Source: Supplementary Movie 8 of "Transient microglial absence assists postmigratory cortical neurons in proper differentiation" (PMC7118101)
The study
The authors examine how microglia are positioned in the developing mouse cerebral wall, and whether their position matters for young neurons in the cortical plate (CP). They use slice culture, live imaging and manipulation of the chemokine CXCL12 and its receptor CXCR4.

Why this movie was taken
It belongs to an experiment placing resin beads soaked in CXCL12 on the basal (outer, meningeal) surface of a cultured coronal brain slice, 400 µm thick, from an embryonic day 15 CX3CR1-GFP mouse. Green is GFP in CX3CR1-expressing cells (microglia; perivascular macrophages are labelled too). Grey appears to be transmitted light. Single panel. White dashed lines show the slice outline and the border between the CP and the intermediate zone; the CP and bead side are labelled. Yellow arrowheads added by the authors mark selected microglia. One image every 10 min; the printed clock runs 00:00 to 24:00 (hours), although the file description says 8 h. Scale bar 100 µm.

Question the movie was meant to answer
How are microglia distributed across the cerebral wall over time with CXCL12 beads along its outer surface, and does their position change?

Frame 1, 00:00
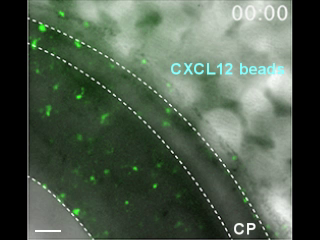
Microglia at this stage are immigrant macrophages spreading through a wall still being built: progenitors divide near the ventricle, and newborn neurons cross the intermediate zone to settle in the cortical plate (CP) beneath the meninges. In other work, microglia around E15 largely vacate the CP and gather in deeper layers and along the meninges. CXCL12, made by the meninges and by progenitors in the subventricular zone, helps draw them there through CXCR4, a G protein-coupled receptor that couples ligand to directed migration. Beads on the outer surface add an ectopic source, testing whether CXCL12 can bring microglia into, or hold them within, a layer they normally avoid.

The slice starts close to that normal arrangement. Most CX3CR1-GFP cells are scattered between the CP border and the ventricular surface, and several sit right along that surface. The CP is sparse: a few cells hug its outer edge, one bright cell straddles its inner border, and a pair lies within it midway along the arc. Some deeper cells have elongated or bent bodies with short processes, consistent with motile, immature microglia, though one frame cannot show movement. GFP cells at or beyond the pial edge may be meningeal macrophages, since the reporter does not separate them. No accumulation toward the beads is evident yet.

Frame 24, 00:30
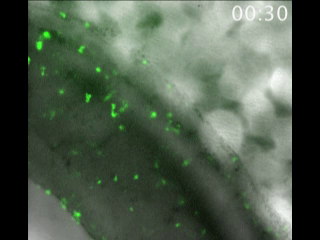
Some microglia below the CP are now crawling outward toward it, the first sign of recruitment toward the bead side. In other work without beads, microglia that start in the intermediate zone mostly move the opposite way, toward the ventricle (PMC8732885), so outward travel from there is notable. One elongated cell, about 90 µm below the CP's inner border at 00:00, can be followed through every 10-minute image: its front closes to about 40 µm from the border by 00:30 while its body trails. A bent neighbour shifts about 35 µm, mostly along the arc. Dim, stretched cells have also appeared at the border ahead of them.

The tissue does not carry them there. The upper cortical wall slides inward by several micrometres over the same half hour, as do the cells in the deep wall, while the cells among the beads stay still. These microglia are therefore moving against the drift.

Not every new CP cell was seen to arrive. Two rounded bodies now bright within the CP develop from faint, smeared signals already there at 00:10 to 00:20, so rising from another depth or gathering of their cytoplasm explains them as well as entry from below. CXCL12 could diffuse this far in half an hour, although matrix binding slows it.

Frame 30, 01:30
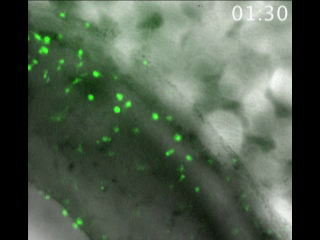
Microglia are entering the CP in this hour and then rounding up, the sequence expected if a guidance cue both draws and holds them. Near the middle of the upper arc, two dim, stretched cells just below the inner border move outward by about 40 µm between 00:30 and 01:00, cross it, and become compact, bright bodies that then barely move. The elongated cell behind them rounds up about 35 µm short of the border, and a deeper neighbour does the same. Farther along the arc, another stretched cell covers about 50 µm in half an hour to reach the border, while a second rounds up just inside. The number of GFP bodies in the CP roughly doubles to more than fifteen, although the upper tissue is drifting inward.

Retraction with rounding suggests loss of front-rear polarity, perhaps because local CXCL12 saturates CXCR4, though activation or stress from slicing could look similar.

Others are still travelling. A deeper cell extends a long, thin process toward the border over about 40 minutes, and GFP-bright swellings then appear along it, probably the cell body advancing. Several deep-wall cells fade in place, so some depletion there is probably change of depth. GFP cells at the pial edge stay put. Entry from below runs against the inward movement described for such cells without beads, but only matched control beads would prove CXCL12 responsible.

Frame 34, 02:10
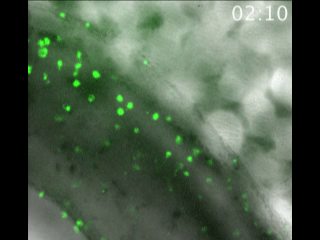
The microglia near the inner border of the CP are advancing in bursts, then contracting and rounding up. The cell that had stretched toward the CP gathers its scattered cytoplasm into one compact body within 10 to 20 minutes. It stops short of where its tip had reached, but its body is now about 65 µm nearer the CP than at 01:00, so the process led a real advance. A deeper cell's GFP seems to collect at the outer end of its process, then stays there. Another border cell instead extends inward, so local probing is not uniformly directed at the beads.

Rounding does not mean inactivity. Two round cells develop GFP-free interiors surrounded by bright rims, probably large vacuoles or phagosomes, although swelling of stressed cells could look alike. The deeper arrival sprouts a small curved process, possibly an engulfment cup.

Farther along the arc, GFP cells appear within the CP, and one apparently shifts outward. That fits recruitment, but focal change remains possible. Most cells already in the CP hold position, and the CP now contains about twenty GFP bodies.

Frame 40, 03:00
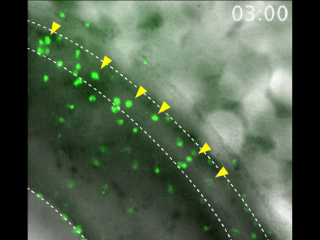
CP occupancy has reached a plateau: about twenty GFP bodies lie there, three to four times the starting number, and over the past 50 minutes that figure hardly changes. The authors' arrowheads mark CP microglia that they regard as recruited from the subventricular and intermediate zones. Those cells now hold position, consistent with recruitment followed by CXCR4-dependent holding or simple loss of motility, but not all were seen entering; one grew from a faint signal already within the CP, and the cluster under the uppermost arrowhead includes a cell present from the start.

Traffic at the inner border runs both ways. Partway down the arc, one cell moves outward over about 30 minutes and comes to rest against a neighbour just inside the CP, close to two others in a short row. Beside them, another leaves the border for the intermediate zone: its compact body stretches and dims, then regathers deeper, briefly trailing a thin process back toward the CP. Such shape cycling is typical of amoeboid migration, and its direction suggests CXCL12 does not override other cues or random exploration.

The outline traced now lies about 30 µm deeper than at 00:00, partly following an inward tissue shift of about 20 µm, so some upper-arc cells that began at the border count as CP cells. The rise in number holds with either outline. One ring-like cell there appears as two bodies, perhaps division, vacuolation or separating neighbours.

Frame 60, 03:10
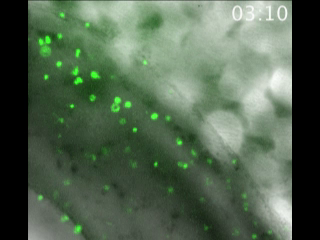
The microglia remain concentrated in the CP, but they are not static: they are remodelling and jostling locally. In the uppermost cluster, the two bodies I thought might reflect division are replaced by one large, dimmer, mottled disc. That weakens the division reading and favours a swollen or vacuolated cell, though overlap between cells remains possible. A rounded neighbour farther along shows a distinct rim around GFP-free space; large phagosomes or stress vacuoles could both exclude cytosolic GFP.

The short row I described as settled has broken up. Its middle cell nearly vanishes while the faint cell on its pial side becomes brighter and elongated, suggesting an outward step or a change in depth. Higher up, a CP cell instead appears to close on a deeper neighbour.

Below the border, one cell advances about a body length along its short process, obliquely to the CP. Cells on the ventricular surface hardly shift, so drift does not explain this. Retention still fits better than uniform attraction to the beads.

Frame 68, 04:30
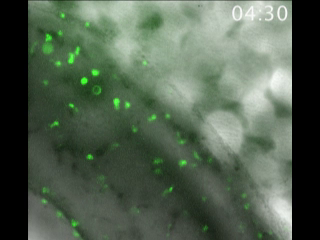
The CP microglia still favour retention with local movement, while deeper cells travel freely. Near the outer wall, one cell steps about a body length toward the pia and stops against an elongated neighbour, having first shared a thin GFP bridge with it, so contact may guide it as much as bead CXCL12. Other CP cells contract into smooth bodies or, like a previously round one farther along, elongate again, so rounding is not always permanent arrest.

Hollowing is dynamic too. One ring-shaped cell becomes lobed, then reopens into a thin rim around a large GFP-free space while shifting slightly outward. Another collapses and reopens before disappearing beside its bright neighbour. Such cycling suggests phagosome or macropinosome remodelling, though the lost ring could equally reflect lysis, overlap or a depth change.

Below, a cell apparently crosses from the deep wall to the ventricular surface, mostly in the last half hour, and others extend processes inward. Bead CXCL12 therefore does not impose one direction across the wall.

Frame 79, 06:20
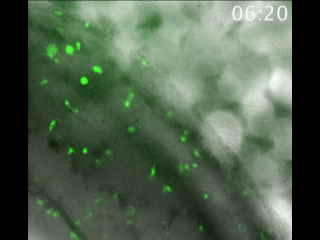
The CP is beginning to lose microglia from view, while those that remain diverge into holding, moving and possibly failing cells. The count of GFP bodies there falls by about a fifth to a quarter over these two hours without a matching burst of cells walking inward, so fading, death and departure from the focal plane are likelier than a general exit into the deeper wall. The hollow, thin-rimmed cell shows one such loss: it is present at 04:40, gone at 04:50 and does not return, while the two bright neighbours beside it stay put. That weakens my phagosome-cycling reading for this cell; terminal swelling and lysis, with cytosolic GFP leaking out, now seems likelier, though a change of depth cannot be excluded. Higher in the CP, a lobed cell rounds into a smooth disc over about an hour, losing its polarity.

Farther along, a CP cell closes slowly on its pial neighbour and touches it by 06:00. In the next 20 minutes the pair realigns toward the pia, probably one displacing or following the other. This outward step fits CXCL12 attraction, but contact could also drive it.

In the deep wall, a compact cell bends, lengthens, then appears as two separating bodies over roughly 70 minutes. Division is plausible, since embryonic microglia proliferate, but a second cell entering focus would look similar. Deep cells still show no common heading toward the beads.

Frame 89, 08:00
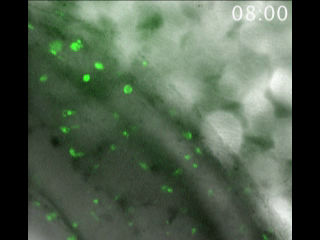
The CP is thinning further rather than being pulled toward the beads: about twelve GFP bodies remain, little more than half the number at 03:00, and the deep wall has not gained the missing cells. My outward-step reading of the touching pair also looks weaker because its members part. The pair separates by 07:10. The outer cell then rounds up within 20 minutes, and by 08:00 its cytosolic GFP surrounds dark spaces, probably large vacuoles. Its partner stretches, dims and travels inward, against the expected bead gradient. In the upper arc the bright CP cells edge outward at the same slow pace as the tissue around them, so that movement is carriage, not chemotaxis.

A round CP neighbour repeatedly pushes out a blunt lobe and retracts it, with almost no net displacement. It is still contractile, so loss of motility does not explain its staying put; high adhesion or a flat local CXCL12 signal are guesses.

Deeper, one bent cell shortens and forms a GFP-rimmed loop at its trailing end that lasts about 50 minutes, perhaps an engulfment cup, though no cargo is visible. Its neighbour sends a thin process sideways. In the short row, one cell slips inward while another apparently steps outward, so traffic still runs both ways.

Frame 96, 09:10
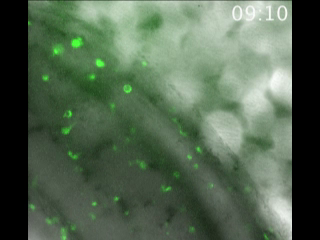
The CP microglia remain held while their bodies change from within, and one may now be failing. The bright round cell in the upper CP, probably the one that kept pushing out lobes, still forms a lobe at 08:20. Between 08:50 and 09:00 it abruptly shrinks and loses most of its GFP while its neighbours stay bright, leaving a faint body slightly displaced along the arc. Membrane rupture could release cytosolic GFP this fast, but so could a move out of focus.

The vacuolated cell nearby does not move; its dark spaces clear into one cavity with a thin rim, probably through vacuole fusion.

At the outer CP, a compact cell stretches into a long, thin form parallel to the pia, so even near the beads movement can be tangential. The short row holds.

Deeper, the looped cell draws its body and loop into one open ring, and its neighbour withdraws, then re-extends, its process outward. This suggests probing rather than sustained travel.

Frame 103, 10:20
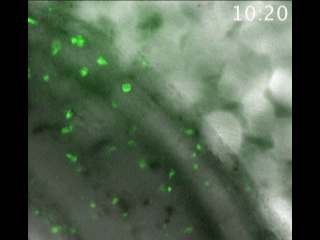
The CP microglia are held in place yet still alive and active, and two cells I thought might be failing now look healthier. The faint body that I took to follow the abrupt dimming before 09:00 brightens, rounds up by 10:00 and moves about a body length along and inward from the pia. If I tracked it correctly, depth change explains its dimming better than rupture. The thin-rimmed vacuolated cell stays put while GFP-bright cytoplasm thickens around its shrinking cavity, so its swelling is at least partly reversible.

The brightest upper CP cell pushes out small lobes, elongates, then at 10:20 resolves into a small round body beside a lobed one. Division, fragmentation or separation of overlapping cells are all possible.

Deeper, the open ring narrows and closes into a compact body, as a sealing phagocytic cup or simple retraction might do. Near the pia, the thin tangential cell shortens into a compact body and edges outward, while a short-row neighbour shifts slightly outward. Both movements are small, so local retention still fits better than sustained attraction.

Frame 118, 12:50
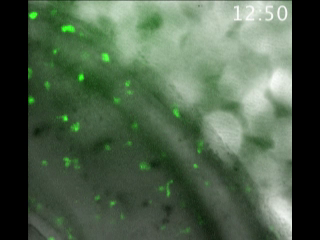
The CP microglia keep turning over in shape, and the thin-rimmed vacuolated cell now goes through what looks most like division. Its cavity shrinks by 11:10, it is a compact round body by 11:40, and it elongates, pinches and separates into two similar, dimmer bodies by 12:50. Fragmentation remains possible, but this fits its recovery better than lysis.

The brightest upper pair, whose separation I noted, rejoins as one lobed mass by 10:40 and moves along and outward with the surrounding tissue, leaving a small fading fragment, so division there looks less likely. The dim, swollen disc nearby narrows to a small body with a faint tail, consistent with collapse or refocusing. At the inner border, the cell that dimmed and recovered elongates after 12:00 and steps inward by about a body length while the border tissue moves outward, so it is beginning to leave the CP.

Near the beads, a cell stretches, then travels about 80 µm parallel to the pia after 11:40. CXCL12 may restrain it to this margin without directing it outward. Below the border, one cell moves inward and meets a neighbour.

The wall itself is spreading: the ventricular surface recedes from the pia toward the edge of the field, while the pia and outer CP of the upper arc shift outward. Opposite drifts of outer and deep cells therefore partly reflect tissue deformation.

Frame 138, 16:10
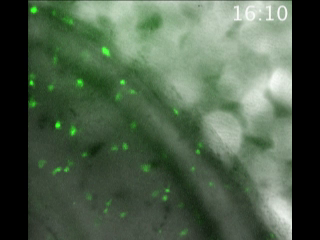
Few microglia are left in the CP, and the two bodies I read as a division are both among them. About eight or nine GFP bodies lie there, against about twenty at 03:00, while the deep wall holds well over twenty. The presumed sisters draw apart slowly within the CP; one becomes compact and bright while the other stays dimmer and stretches. Persistence for over three hours favours division over fragmentation, although a shared origin remains an inference.

In the upper arc, cells nearest the pia shift outward by roughly a body length together with the tissue around them, which is carriage rather than CXCL12 chemotaxis. The cell that stepped away from the inner border continues inward while the border beside it moves outward, so it now lies in the intermediate zone; a cell left behind or crawling would look the same. The large lobed mass narrows and then loses most of its signal after 15:00, through decline or departure from the focal plane.

Active movement continues against the expected bead gradient. One dim CP cell stretches inward before its cytoplasm gathers deeper. A deeper cell extends inward at 14:00, branches, then rounds up by 15:00, ending deeper; part of that displacement is probably tissue drift. Near the beads, the previously travelling cell stays local.

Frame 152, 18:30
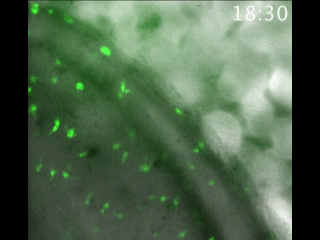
Contact between neighbours now organises the few microglia left in the CP more visibly than the beads do. Partway along the arc, the two presumed daughters come back together with a third cell just deeper: after 17:20 the brighter daughter stretches inward and meets that cell, and between 18:00 and 18:30 the dimmer daughter closes in from the pial side, so that all three form one branched cluster. Contact, adhesion or a shared target, such as a dying cell, could bring them together, though overlap in depth could look the same.

Deeper, one cell rounds up at 16:30, then elongates into two lobes and extends a thin inward tail without advancing; reversible rounding explains this, and so would an incomplete division. Its neighbour repeatedly opens and reshapes a GFP-free cavity, consistent with vacuole or phagosome remodelling. Near the lower border, a cell appears to stretch outward at 18:10 and regather closer to the CP, although a faint cell was already there.

Small inward shifts of several deep cells accompany a similar shift of a dark tissue feature, so they probably reflect deformation. Cells beside the beads hold position but do not increase, so CXCL12 is not building an accumulation there.

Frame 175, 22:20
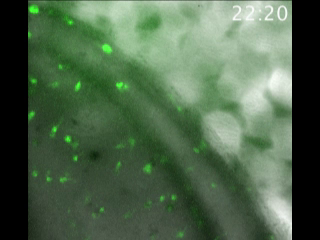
Only about five separate GFP bodies remain in the CP, and the most stable of them is a contact cluster rather than a cell lined up on the beads. The three-cell cluster stays together for nearly four hours, its members only rearranging and finally drawing compact, as expected of adhesion or a shared target rather than a passing encounter. A round cell higher along the arc slowly becomes a spindle by about 20:20. It now lies some tens of micrometres beneath the CP's inner border, having left the plate, so it tells us about shape change in the intermediate zone and not about holding by CXCL12.

Deeper, a bilobed cell narrows at its waist and resolves into two bodies by 20:20; by 22:20 one is bright with a thin outward process and the other faint, so division is possible but overlapping cells or cytoplasmic flow fit too. Its vacuolated neighbour fills its cavity, briefly sends a long process inward at 21:00, withdraws it, and ends compact beside a dim new body.

Several deep cells shift inward together with a dark tissue feature, consistent with deformation. Bead-side cells dim without travelling; bleaching, focus or declining health could explain that.

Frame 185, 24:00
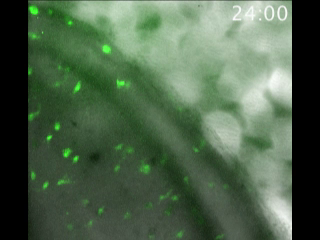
The CP ends the day sparsely populated again, so neither CXCL12 attraction nor retention has kept the early arrivals visible there. About five separate GFP bodies remain, one being the three-cell cluster, which reshapes without dispersing. Bead-side cells fade or hold rather than accumulate. Ligand loss, departure, depth change and declining health could all contribute.

Deeper, the elongated cell and its faint partner become two similarly bright bodies by 22:40, about 40 µm apart and then nearly 50. The gap between them is GFP-free from 22:50 to 23:10, then a faint thread spans it at 23:20 and 23:40 and is gone by 24:00. Because the thread appears after a clean gap, renewed contact between processes explains it better than a persisting division bridge. Division is still plausible, since one cell rounded up, became two-lobed and then resolved into two lasting bodies, but it is not proved.

The formerly vacuolated neighbour and its dim companion give way by 22:40 to one broad, lobed cell deeper in the wall, suggesting that their outlines merged by contact or that one cell spread. It then contracts and edges inward beside a smaller cell, more than the slight tissue drift.

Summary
Embryonic microglia are motile macrophages that use CXCR4 to sense CXCL12, normally supplied by the meninges and the subventricular zone. Here beads add CXCL12 on the pial side. At 00:00 only about six GFP bodies lay in or on the edge of the cortical plate (CP). Over the next two hours the number rose steadily to about twenty. Several of these cells can be followed from 25 to 90 µm below the inner border toward or across it, although the upper tissue was drifting inward by about 20 µm. Others brightened within the CP from faint signals, so change of depth contributed too. Arrivals rounded up, and the count stayed level until about 04:30. It then fell to about twelve by 08:00, seven or eight by 12:50 and five by 24:00, touching cells sometimes counting as one. A vacuolated CP cell present at 08:00 apparently became two by 12:50; both bodies joined a third cell by 18:30 in a cluster that lasted to 24:00. Meanwhile the ventricular surface receded and upper CP tissue moved outward by 60 to 75 µm, carrying bright cells with it.

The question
The movie answers this partly. Microglia do change position: some deeper cells move outward and the CP fills in the first two to three hours, when the authors' arrowheads mark cells they regard as recruited. In slices without beads, intermediate-zone microglia instead tend to move toward the ventricle (PMC8732885), as companion E14 slices of this study show. Early recruitment by CXCL12 is therefore a fair reading. It is not sustained: the CP empties again and no crowd builds up against the beads. Visible cells outside the CP also fell between 03:00 and 08:00, so much of the early decline is loss from view, not migration inward. Later outward movement in the upper arc is largely tissue carriage. The border is not traced after 03:00, so later counts follow the dark band beneath the CP and are approximate. Cause remains open, because this movie has no control beads or CXCR4 blockade.

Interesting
A hollow CP cell (08:00) refilled, then apparently divided (12:50). Vacuolation could therefore be digestion or reversible stress rather than death. I am moderately confident, since overlap is hard to exclude. Thin optical sections with membrane, lysosome, nuclear and apoptotic-cargo markers would test it.

Many CP cells were bright and round, some of them hollow. High CXCL12 might suppress polarity, but a rounded, hollow microglial cell also migrates outward through the CP in a companion wild-type slice without beads, so this shape needs neither beads nor arrest. Comparing shape and speed around control beads, across CXCL12 doses and with CXCR4 blockade would separate dose, layer and damage.

One CP cell that had stayed for hours left inward after 12:00 while the border tissue moved outward. Ligand depletion, CXCR4 internalisation, other cues or loss of adhesion to moving tissue might release such cells. I am fairly sure of the exit and unsure why. Volumetric tracking against tissue landmarks, with fresh beads added later and receptor imaging, could decide.

